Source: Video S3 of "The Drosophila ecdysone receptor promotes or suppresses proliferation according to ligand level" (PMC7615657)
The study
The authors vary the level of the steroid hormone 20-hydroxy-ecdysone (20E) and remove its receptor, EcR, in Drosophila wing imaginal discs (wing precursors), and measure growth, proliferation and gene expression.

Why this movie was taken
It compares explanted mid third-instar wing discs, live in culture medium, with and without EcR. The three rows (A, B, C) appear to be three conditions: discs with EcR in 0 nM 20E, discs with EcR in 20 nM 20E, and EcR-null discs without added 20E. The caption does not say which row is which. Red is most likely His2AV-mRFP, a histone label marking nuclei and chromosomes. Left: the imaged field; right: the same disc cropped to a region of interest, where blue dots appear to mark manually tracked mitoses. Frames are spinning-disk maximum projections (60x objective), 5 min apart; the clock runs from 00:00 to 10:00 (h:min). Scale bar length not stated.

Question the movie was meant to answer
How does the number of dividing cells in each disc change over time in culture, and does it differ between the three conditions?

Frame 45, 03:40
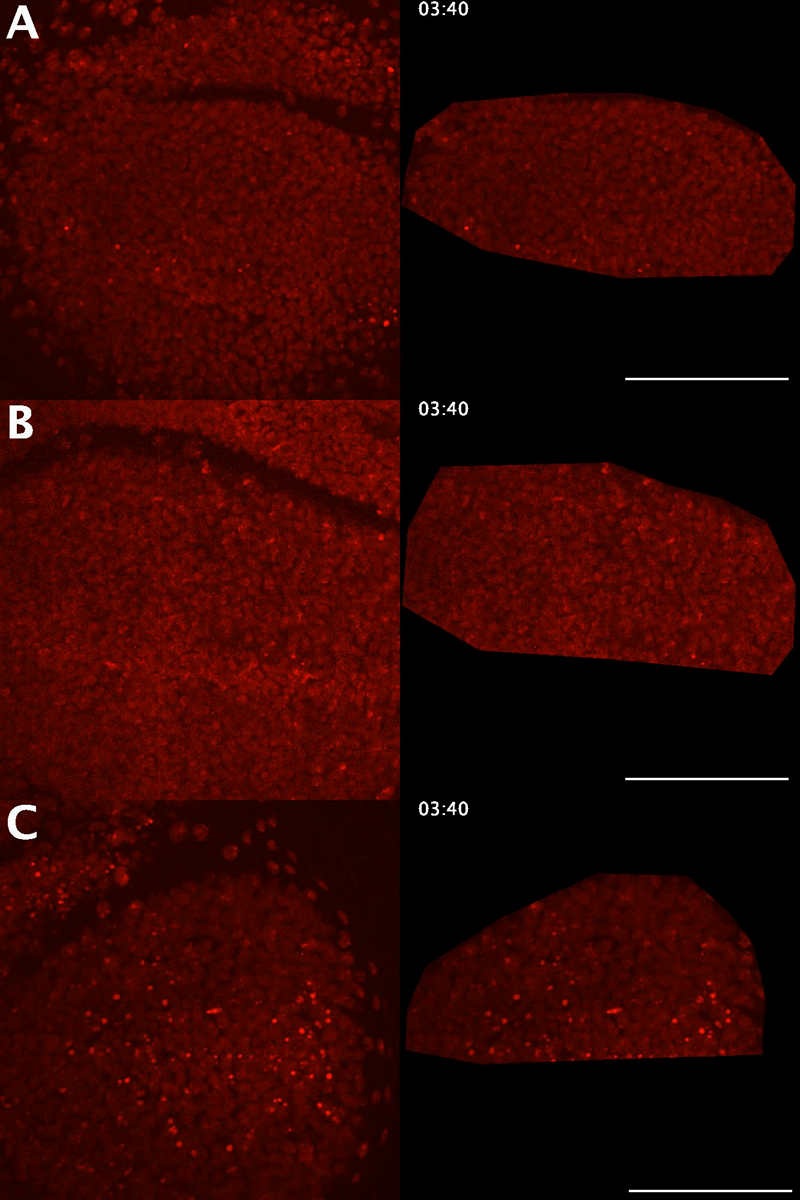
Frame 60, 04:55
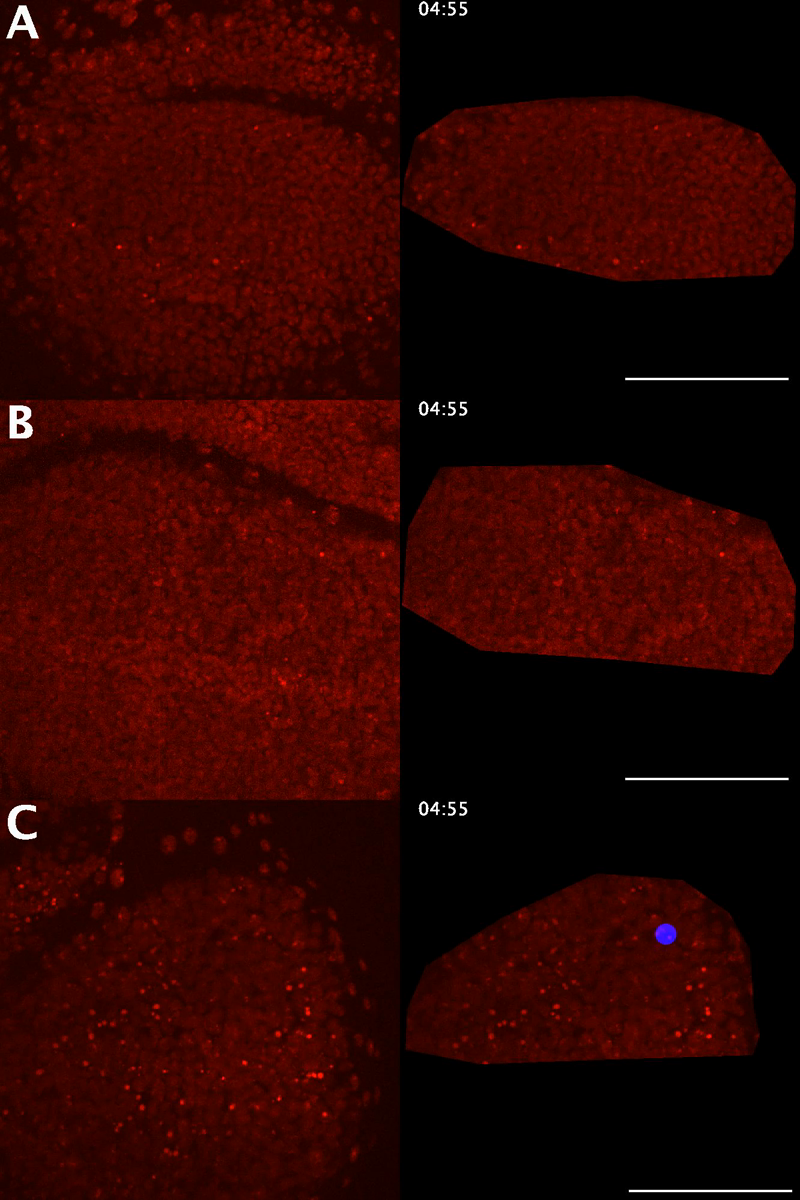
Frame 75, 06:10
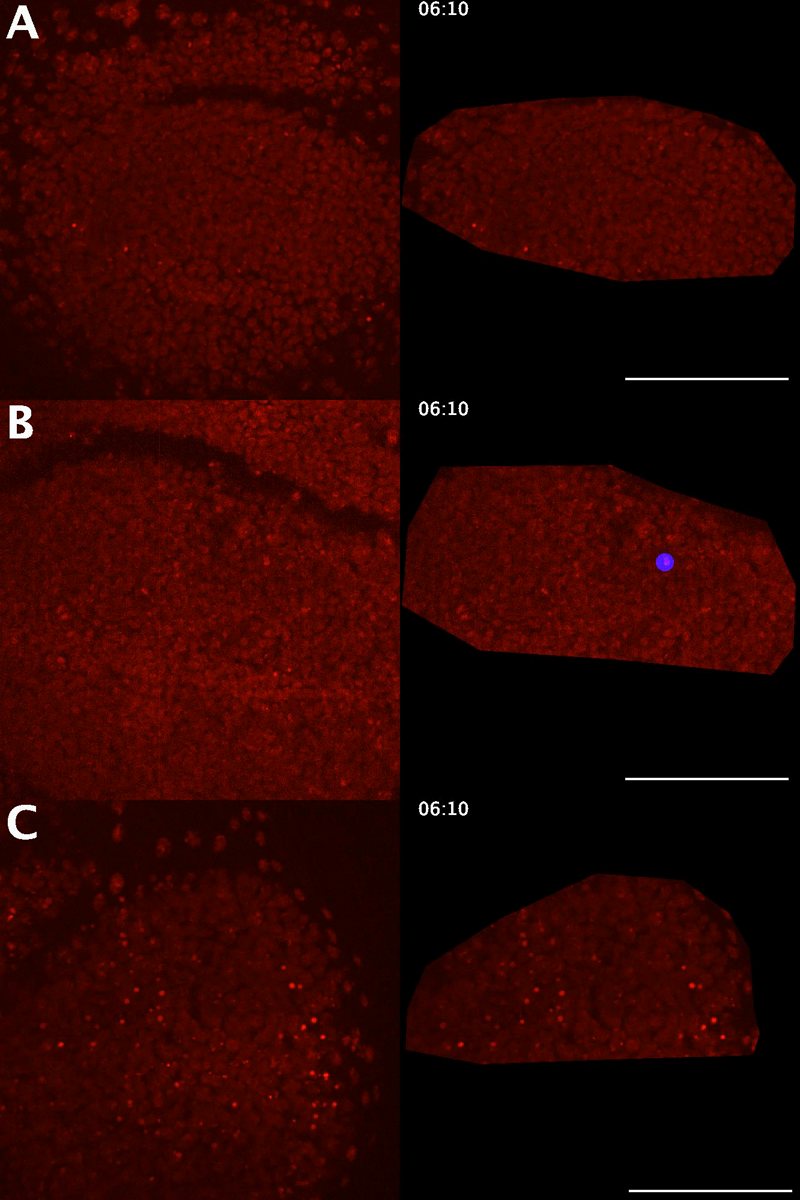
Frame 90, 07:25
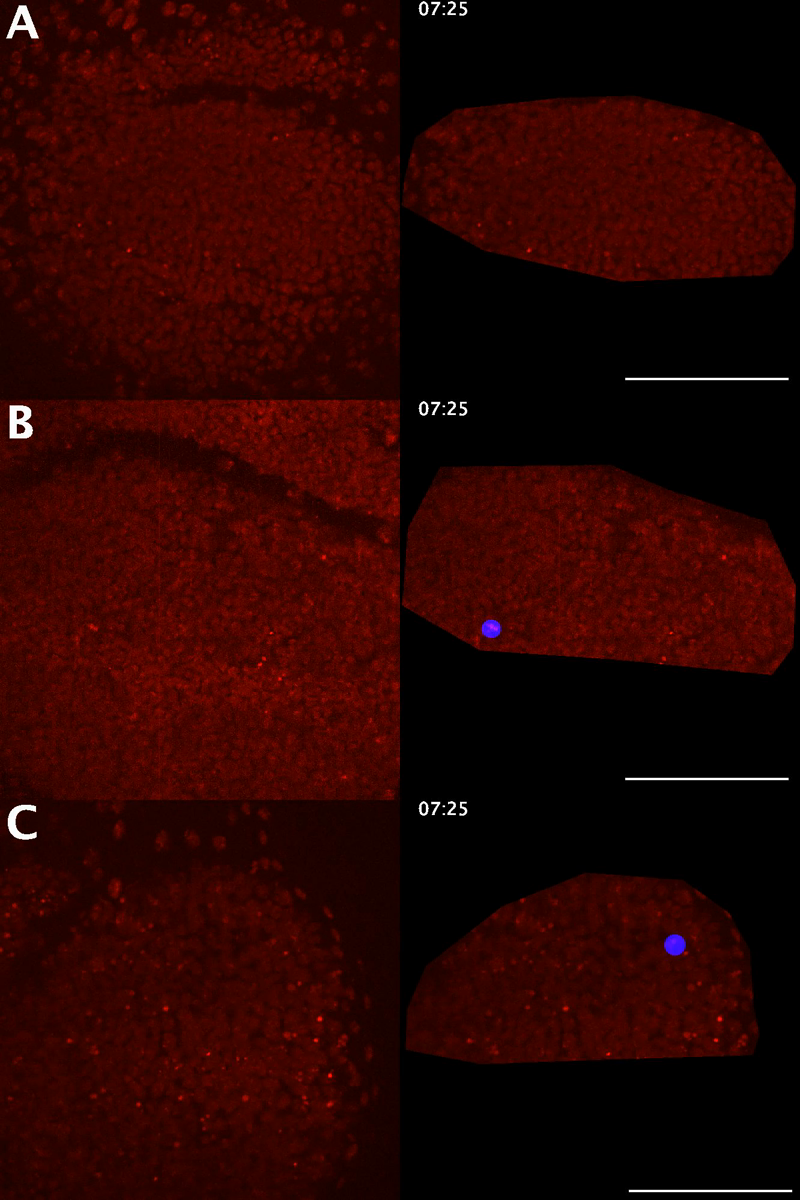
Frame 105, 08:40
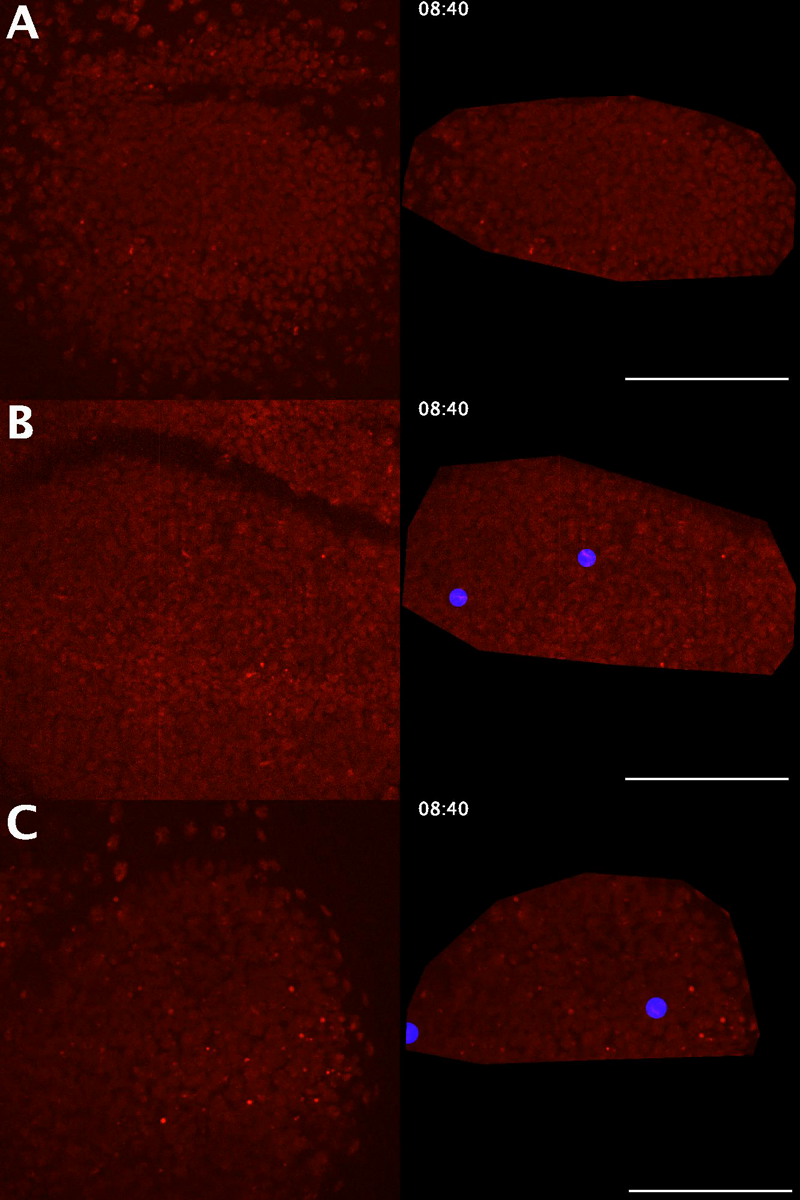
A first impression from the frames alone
A transient wave of condensed nuclear bodies rises and falls while the same pouch keeps dividing. Seen: small round histone-bright bodies are present from the start, roughly double between 02:25 and 03:40, stay high to about 05:00-06:00, then fall well below the peak by 10:00. They stay unmarked and persist, unlike metaphase plates. C's divisions dip around the rise and recover as the bodies decline. Neither A nor B shows a comparable mid-movie rise. Established: apoptotic wing disc nuclei condense, and fragments are extruded basally and cleared; dying disc cells can send mitogenic signals to neighbours. Inference: one synchronous episode of death, perhaps triggered by explantation and specific to this genotype or medium, followed by clearance. The later increase in division might be compensatory proliferation. Alternative: focus drifts toward a basal layer of debris; C's interphase nuclei also look less sharp in this period.

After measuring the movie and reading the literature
Transient burst of dying-looking nuclei in one disc
In one of three cultured fly wing discs, probably the one lacking the ecdysone receptor, the number of small, bright, dead-looking nuclear bodies rose two- to threefold around four hours and then fell, and the later recovery of cell division need not depend on it because a disc without the burst recovers too.

First, what could not be tested: there is no caspase label, no z-stack and no second disc per condition. Apoptosis, its cause and any link to the receptor are inferences from one disc.

What is seen: in 1 of 3 discs of Video S3 (row C), compact histone-bright bodies in the pouch rise from about 24 per frame at 01:30-02:25 to 66 at 03:30-04:55, then fall to about 15 in the last hour; rows A and B have no comparable rise, though A shows a slight one at strict thresholds. Merging neighbouring fragments leaves a 2.5-fold rise, 20 to 52. Tracking gives 52 new long-lived bodies in hour 3-4, against 12 and 25 in the two hours before. Births are spread over many frames, so this is a raised rate and not one synchronous event. C also holds more bodies than A or B from the first frame.

The bodies look like dying nuclei: small, round, lasting an hour or more, often in fragment clusters. A true metaphase plate in the same crop is larger, elongated and splits within minutes.

Imaging faults explain the rise poorly. Inserted bodies were found at 92-100% in every row and tested frame. Peripheral nuclei stayed almost equally sharp through the rise, and interphase texture fell alike in all three rows. Blur grows after about 04:30 and the disc shifts, so part of the fall may be bodies leaving the imaged depth.

The link to later division is not supported. Row B, without a wave, has the same trough and recovery: 3 marked divisions in hour 4-5 and 13 two hours later. C's divisions had fallen before the births peaked. Its 40 late divisions are no closer to bodies than chance. That test would detect half of the divisions lying beside bodies, but misses a quarter about half of the time. Figure 3B also shows a dip in both the wild-type 20 nM and EcR-null averages.

The paper scores mitoses only and mentions no death. Its other movies lack a histone channel, and its Supplementary Figure 3 is brightfield. Dead cells in cultured discs are already a recognised problem, although another study saw no rapid caspase activation over 18 h. What remains new is a time course in one disc, probably EcR-null by elimination and listing order. The deciding test is caspase imaging through depth in several EcR-null and sibling discs in the same medium, with unilluminated controls.

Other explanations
1) Focus drift into a basal debris layer: about 0.1 for the rise. Against: peripheral sharpness nearly flat in frames 31-49, texture loss equal in A and B, births spread over frames, max projections of a stack. For: the disc shifts about 11 and 20 px over frames 31-61, and blur after frame 55 may explain part of the fall (about 0.3). Not excludable without z.
2) Bleaching or display scaling: about 0.02.
3) Mitotic arrest: about 0.05; bodies are round, small, long-lived, fragmented.
4) Phagocytes carrying debris: about 0.1 for a minority.
5) Damage to this disc (dissection, light, osmolarity) versus EcR genotype: damage favoured, but one disc per condition cannot decide.
6) Compensatory proliferation: B has the same trough (3 per hour in hour 4-5) and recovery (13 in hour 6-7) with no wave; C's divisions fall by hour 2-3, before births peak in hour 3-4. C's late divisions (40) lie no closer to bodies than random points (median 23.1 px; null 18.2, 12.1-27.9). Positive control now run: the test finds clustering in 0.92-0.98 of simulations if half the divisions lie near bodies, but only 0.39-0.50 if a quarter do, so a minority or a diffuse, long-range signal is not excluded.

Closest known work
Nearest: PMC12180983 (opened, passages), ex vivo disc protocol whose troubleshooting reports dead cells in cultured early third-instar discs (osmolarity, excess 20E) and warns of phototoxicity. Same: death in explants. What is left as new: only a 10 h time course of the bodies in one mid third-instar, probably EcR-null, disc.
PMC4159298 (opened, passages): cleaved caspase 3 showed no rapid induction of apoptosis in the first 18 h of wing disc culture; fixed discs, so the wave is not an inevitable result of explantation.
PMC5042436 (opened, passages): caspase-3-positive cells counted in cultured wing discs at +6, +12, +18 h; counts not seen.
PMC4510524 (opened, passages): low ecdysone in vivo shrinks discs without more caspase staining; receptor present.
PMC8602387 (opened, passages): discs that stop proliferating under controlled ecdysone show no cell death.
PMC3720226 (opening of abstract only): EcR knockdown and wing margin cell cycle; not opened.

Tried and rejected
Bleaching or contrast-driven detection: rejected. Sudden focus jump: rejected for the rise, not for part of the fall. Softer nuclei peculiar to C: rejected; texture falls alike in all rows. Fragment overcounting as the whole rise: rejected; 2.5-fold remains after merging. Single synchronous death event: rejected. Compensatory division: no support by timing, by row B, or by distance, with limited power for a minority effect. Pouch-only wave: unresolved; the hinge counts rise little (7, 10-11, 7 at frames 25, 33-49, 89; stricter 4 to 5) but the region is small and the fold moves. A check failed for a missing module.

